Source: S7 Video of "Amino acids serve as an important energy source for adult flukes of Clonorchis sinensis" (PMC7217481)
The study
The authors keep adult Clonorchis sinensis, a parasitic fluke of the bile ducts, in culture and ask which nutrients it can use for energy. They vary glucose and amino acids in the medium, and use MB05032, an inhibitor of the gluconeogenesis enzyme fructose-1,6-bisphosphatase, to test the role of gluconeogenesis.

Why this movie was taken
It is one of eight recordings of flukes kept in four culture solutions, each with or without MB05032. This one is the untreated group in 1 × Locke's, an inorganic solution with no added nutrients. The flukes were taken from bile ducts of rats infected 8 weeks earlier, cultured at 37°C with 5% CO2, and filmed on day 5 under a stereoscopic dissecting microscope. Single panel, no fluorescent marker; colours are those of the worms and the lighting. Several whole flukes lie in the field. The matching still images are given as × 32; no scale bar or clock is shown, and the frame interval is not stated.

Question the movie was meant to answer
What are the body shape and motility of untreated adult flukes after 5 days in this solution?

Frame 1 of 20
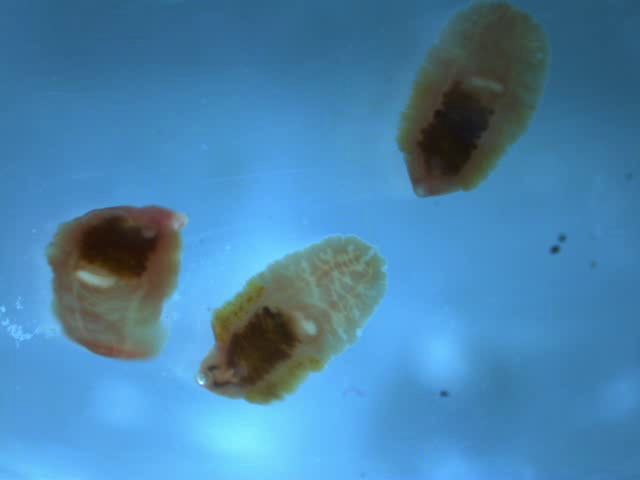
Three adult *Clonorchis sinensis* lie free in solution, living on what they stored before leaving the rat bile ducts, because 1 × Locke's supplies only salts (sodium, potassium and calcium chlorides with bicarbonate; PMC3527588) and no fuel. Each fluke is a flat, hermaphroditic worm whose muscle layers lengthen, shorten and bend the body, while suckers anchor it. The oral sucker sits at the narrow front tip. Behind it, the uterus is packed with tanned eggs and forms the dense dark mass, flanked by granular yolk glands. The pale compact body behind the uterus is probably the sperm-filled seminal receptacle, and the branching pale tree in the hind body of the middle fluke is probably the testes.

Flukes normally take up host glucose and store glycogen, which they ferment to power muscle and egg production. The study asks whether they can also make glucose from amino acids through fructose-1,6-bisphosphatase. These worms have no inhibitor, so they give the nutrient-free baseline.

On day 5 the organs remain distinct and the body walls look largely intact. The bodies are short and broad with scalloped margins rather than slender and leaf-like, and the nearest one is almost square with its hind edge apparently curled. This suggests contracted longitudinal muscle, though folding or loss of tone could contribute. One frame cannot establish motility or survival.

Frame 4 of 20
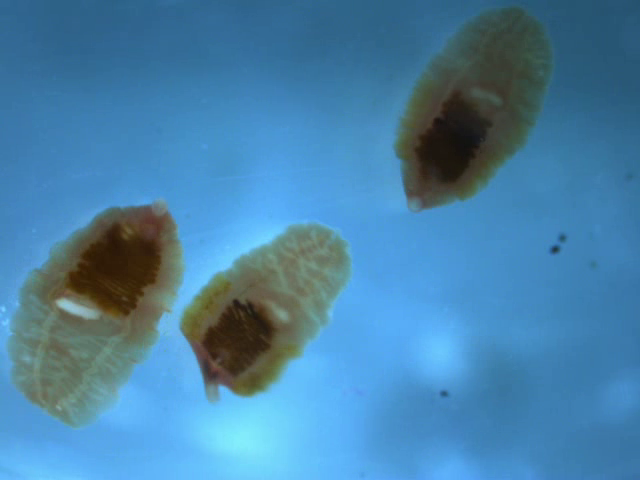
All three flukes are alive and working their muscles after five days without supplied nutrients, each moving differently, so a fluid current cannot account for it. The squarish fluke unrolls its hind body into a full leaf, briefly folds one hind margin up again, then flattens. Its earlier shape was therefore mainly a fold, not the longitudinal contraction I favoured.

The middle fluke first keeps its front blunt and rounded as the egg-filled uterus lengthens, then shortens its midbody and pushes out a narrow neck tipped by the oral sucker. Circular muscle probably squeezes the forebody while longitudinal muscle relaxes, using the soft tissue as a hydrostatic skeleton; rolled edges may add to the narrowing. The uterine coils deform passively. The far fluke similarly blunts and re-extends its head while shifting headward.

Nerve-muscle control and ATP supply thus persist, probably fuelled by remaining glycogen or other internal reserves, though movement cannot identify the source.

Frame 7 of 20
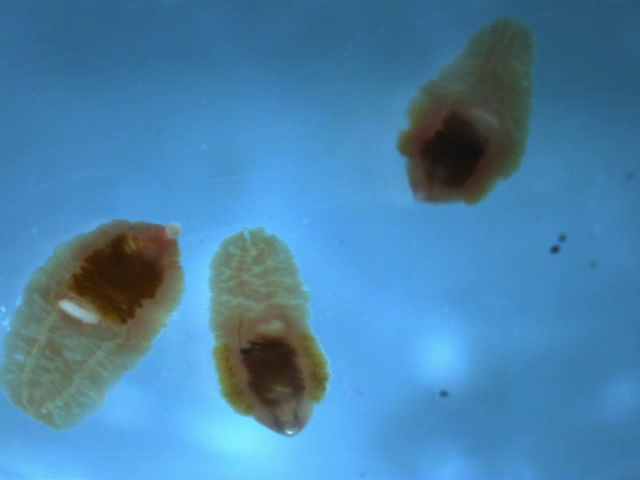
The middle fluke runs through a probing stroke and recovery. It stretches its forebody into a longer, thinner neck while its hind body swings a little to one side, then pulls the neck back into a short, broad cone as the whole body swings back much further the other way. The cone opens so abruptly that the neck was probably partly a forebody folded or turned edge-on, so circular-muscle squeeze explains less of it than I proposed. In the flattened cone, two dark lines diverging behind the oral sucker are probably the gut caeca with leftover contents; a fine dark line beside the back of the uterus fits the same gut running on toward the hind body. Its hind body tapers, then broadens again, so narrowing is reversible there too.

The far fluke shortens slightly, re-extends, then contracts more strongly, losing about a sixth of its length: its uterus bunches up, its hind body narrows and one side margin bulges, consistent with longitudinal contraction plus folding. The nearest fluke mainly shifts its sucker-bearing head, so activity is uneven among worms.

Repeated contraction and recovery show that these unfed worms still relax as well as shorten, but none has clearly crawled away. In bile ducts, such movements would probably serve searching and attachment.

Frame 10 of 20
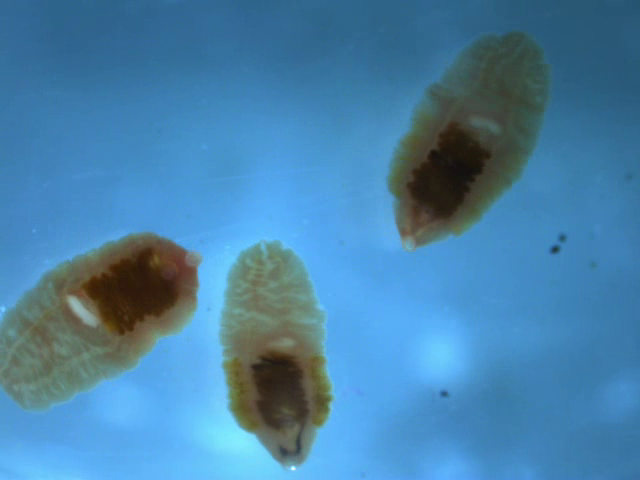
The middle fluke is moving material through its gut, adding visceral movement to the body-wall activity already seen. Its dark contents lie as a thin streak beside the uterus, then reappear as a thick streak in one side of the hind body and a line in the forebody. Finally the hind streak disappears and a dark U spans both sides just behind the oral sucker. This supports the caecal identification, with the U probably marking the gut fork. Fluke caeca are blind-ended, so contents must shuttle back and forth; caecal muscle, body squeezing or both could drive this. The material may be leftover host food, but its movement does not show that it supplies energy.

The far fluke relaxes from its bunched state into a leaf, its uterine coils spreading passively. The nearest fluke, quieter before, folds its hind end over, reopens it and swings its body round. Strong contraction thus remains reversible without supplied nutrients.

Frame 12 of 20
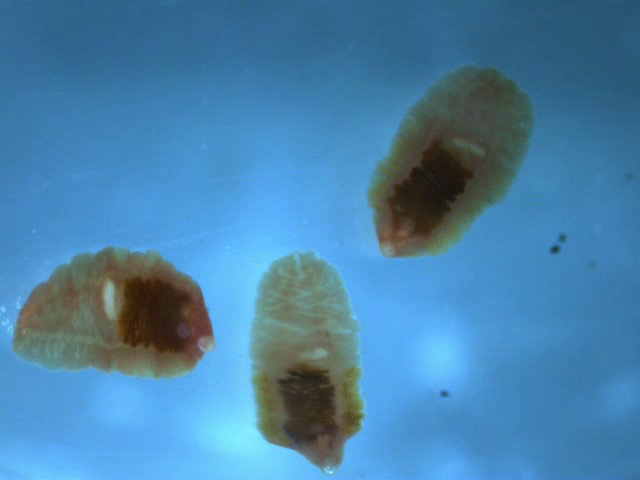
The far fluke makes the largest stroke so far. Its body lengthens by about a quarter as the forebody stretches into a long column about as narrow as the uterus, while the hind body stays broad and in place; then the column shortens and widens. Circular muscle probably squeezes while longitudinal muscle relaxes, with rolled margins adding to the narrowing. The uterus stretches along with it and then bunches up again, so strain passes through the whole forebody. On recovery the hind body is pulled forward and the seminal receptacle lies about an eighth of a body length further headward, while the head gives back only part of its reach. Marks on the dish floor stay still and the other flukes shift in different directions, so this is probably a partial crawling step, with an incomplete grip at the head, rather than shared drift.

The middle fluke's gut contents pass from the fork into one hind caecum, the one opposite to that which held the earlier thick streak, and leave it again, with dark material visible beside the front of the uterus. Material can therefore switch sides by way of the fork. The body tilts and narrows slightly, then shortens a little, so both caecal muscle and body squeezing could drive this.

The nearest fluke bunches up, with its head and hind margin curled, then partly reopens. All three unfed worms can still contract strongly and at least partly recover.

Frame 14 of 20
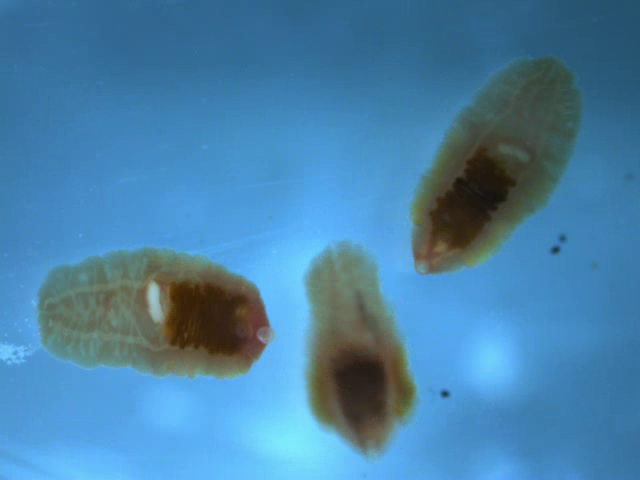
The flukes continue to reshape themselves, but their largest displacement here is passive. Between the last two frames all three shift the same way by about a fifth of a body length, and so do the scratches and light patches on the dish floor, so the dish itself was moved rather than the worms or the fluid. Relative to the dish, the far fluke keeps the headward position it had gained, which supports the partial crawling step.

That fluke steadily lengthens, by about a sixth, and slims slightly, consistent with relaxing longitudinal muscle. The nearest uncurls its hind margin fully. Two pale lines, seen whenever its hind body lies flat, flank its testes and draw together toward the hind end; these are probably caeca holding no dark material, since *Clonorchis* caeca run unbranched, though lateral excretory ducts are possible.

The middle fluke's dark gut contents leave the fork and appear faintly in both hind caeca while its body length and width stay almost unchanged, which favours caecal muscle over body squeezing; a thicker streak then shows on one side. Its hind body next narrows abruptly without lengthening. It has also gone out of focus, so it probably arched or rolled off the dish floor rather than simply being squeezed. Day-5 unfed worms thus retain bending and gut motility.

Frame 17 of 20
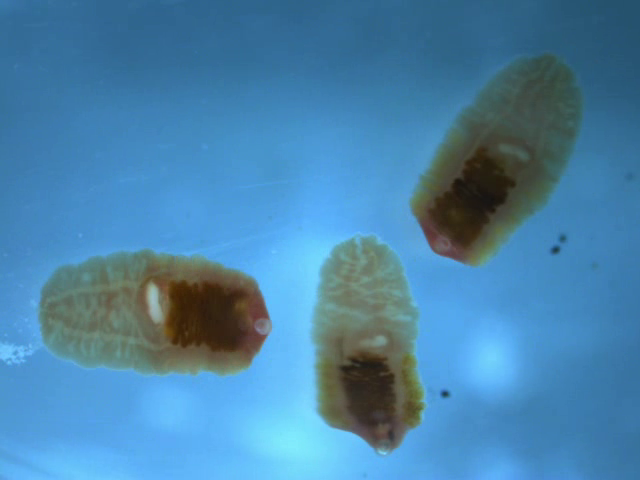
The flukes now make mostly local movements and stay in place on a dish that no longer shifts, since the debris lying beside the nearest fluke does not move. The middle fluke drops back flat: its hind body broadens abruptly with almost no change in length, and its uterine coils and seminal receptacle become sharp. This supports the arch or roll I proposed over true squeezing. The pale bands across its hind body return with the same pattern as before the roll, joined in a branching network, so they are probably mostly testis branches, with wrinkling of the body wall possibly adding to them.

Its dark gut contents leave the streak seen in one hind caecum and reappear near the fork, with a faint line on the opposite side. Caecal muscle could do this, though the simultaneous flattening may have squeezed them too.

The far fluke withdraws its pointed head into a blunt front and swings its oral sucker toward the midline, while its hind body stays still. The nearest briefly pulls its front back, shortening by nearly a tenth, and re-extends. Independent control of the forebody thus persists in these unfed worms.

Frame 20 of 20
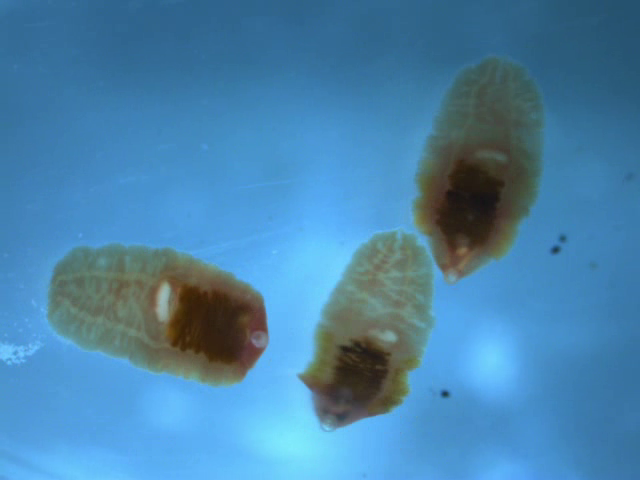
The unfed flukes end the recording still able to bend, arch and recover. The far fluke bunches its forebody while its hind body narrows, and the whole worm blurs as it does so, so it probably arched or rolled off the dish floor. It then settles as a long, straight leaf facing a new direction, its seminal receptacle shifted mostly sideways, so this is turning rather than headward crawling. Finally it shortens its forebody and pushes out a narrow head.

The middle fluke straightens and lengthens, then swings head and tail in opposite directions, bringing its hind end against or very near the far fluke. Its forebody shortens with one margin folded to a point and its uterus bunched, probably from uneven longitudinal contraction. Before this bend, dark contents leave one hind caecum while two arms mark the gut fork; the body lengthens in the same step, so caecal muscle and body-wall movement cannot be separated here.

The nearest fluke blunts its head, moves its oral sucker aside and back, and turns slightly. Day-5 worms thus remain broad leaves with reversible movements, and none crawls onward in this stretch; this recording alone cannot show whether gluconeogenesis supports them.

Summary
Adult flukes move by setting longitudinal and circular muscle against soft, nearly incompressible tissue, while folding and rolling also change their outline. Locke's solution supplies no fuel, so this work must draw on internal reserves, probably glycogen. Times are frame numbers because the interval is unknown.

All three worms were active on day 5. The nearest fluke unfolded from a square shape (frame 1) into a leaf (frame 2), refolded its hind margin (frames 3 and 8), bunched and curled (frame 11), then reopened (frames 12–13). The middle fluke stretched its neck (frame 5), withdrew it while swinging round (frame 6), probably arched or rolled (frame 14), lay flat again (frame 15) and bent with a pointed margin (frame 20). Its dark gut contents moved between the fork and both caeca. The far fluke bunched (frame 7), relaxed (frame 8), stretched its forebody into a column (frame 11), drew its hind body forward (frame 12), lengthened (frames 13–14) and arched and turned (frames 18–19). The shift shared by all worms between frames 13 and 14 was the dish moving. The egg-filled uterus deformed with the forebody throughout.

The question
The movie answers this clearly for these three worms, but only partly for the group. After five days, untreated flukes in 1 × Locke's are broad, flattened leaves with finely scalloped margins, distinct organs and no obvious breakdown of the body wall (frames 1, 12, 20). The square outline in frame 1 was mainly a temporary fold.

All three remain motile: they shorten, extend, bend and recover (frames 2–20). None crawls steadily, but the far fluke's seminal receptacle advances headward by almost a third of a body length between frames 1 and 13, part of it in one stretch-and-pull stroke (frames 10–12), and then stalls. Persistent activity fits other work in which adults survived up to about 60 days in this solution (PMC3527588). In the companion recording of MB05032-treated flukes in the same solution, two curled worms change outline far less from frame to frame (median about 5% of body area, against about 20% here), but the frame intervals are unknown and the worms few. Without a clock or a day-0 recording, the movie cannot show movement rate, decline from fresh condition or dependence on gluconeogenesis.

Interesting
1. The middle fluke's dark gut contents switch sides: a streak in one hind caecum (frame 9), then the fork (frame 10), then the opposite caecum (frame 11). Between frames 12 and 13 they move from the fork into both caeca while body length and width hardly change, suggesting that caecal muscle can work independently of the body wall. I am moderately confident, though body squeezing or tilt could contribute in the other steps. Timed imaging of dye-fed worms, with body shape tracked, would test this.

2. The nearest fluke, and less clearly the far one, shows pale lines that are probably empty caeca (frames 2–20 and 14), whereas the middle fluke still holds dark material. The worms may have entered culture with different amounts of host food, or emptied their guts at different rates. The difference in dark contents is fairly clear, but its cause is uncertain; viewing side could matter, and the pale lines could be excretory ducts. Follow individuals from day 0, then compare gut contents, glycogen and motility.

3. The forebody, particularly of the nearest fluke, looks pink near the oral sucker (frames 7–20). The same worm's hind margin turns similarly reddish when folded double (frames 3, 8, 11) and pale again when flat (frame 14), so tissue thickness or curling probably explains much of it. A haem protein in the tissue could still supply the pigment: the myoglobin CsMb1 lies throughout the adult parenchyma rather than in the forebody alone (PMC8483323). Confidence is low. Microspectrophotometry of flat and folded tissue would test this.

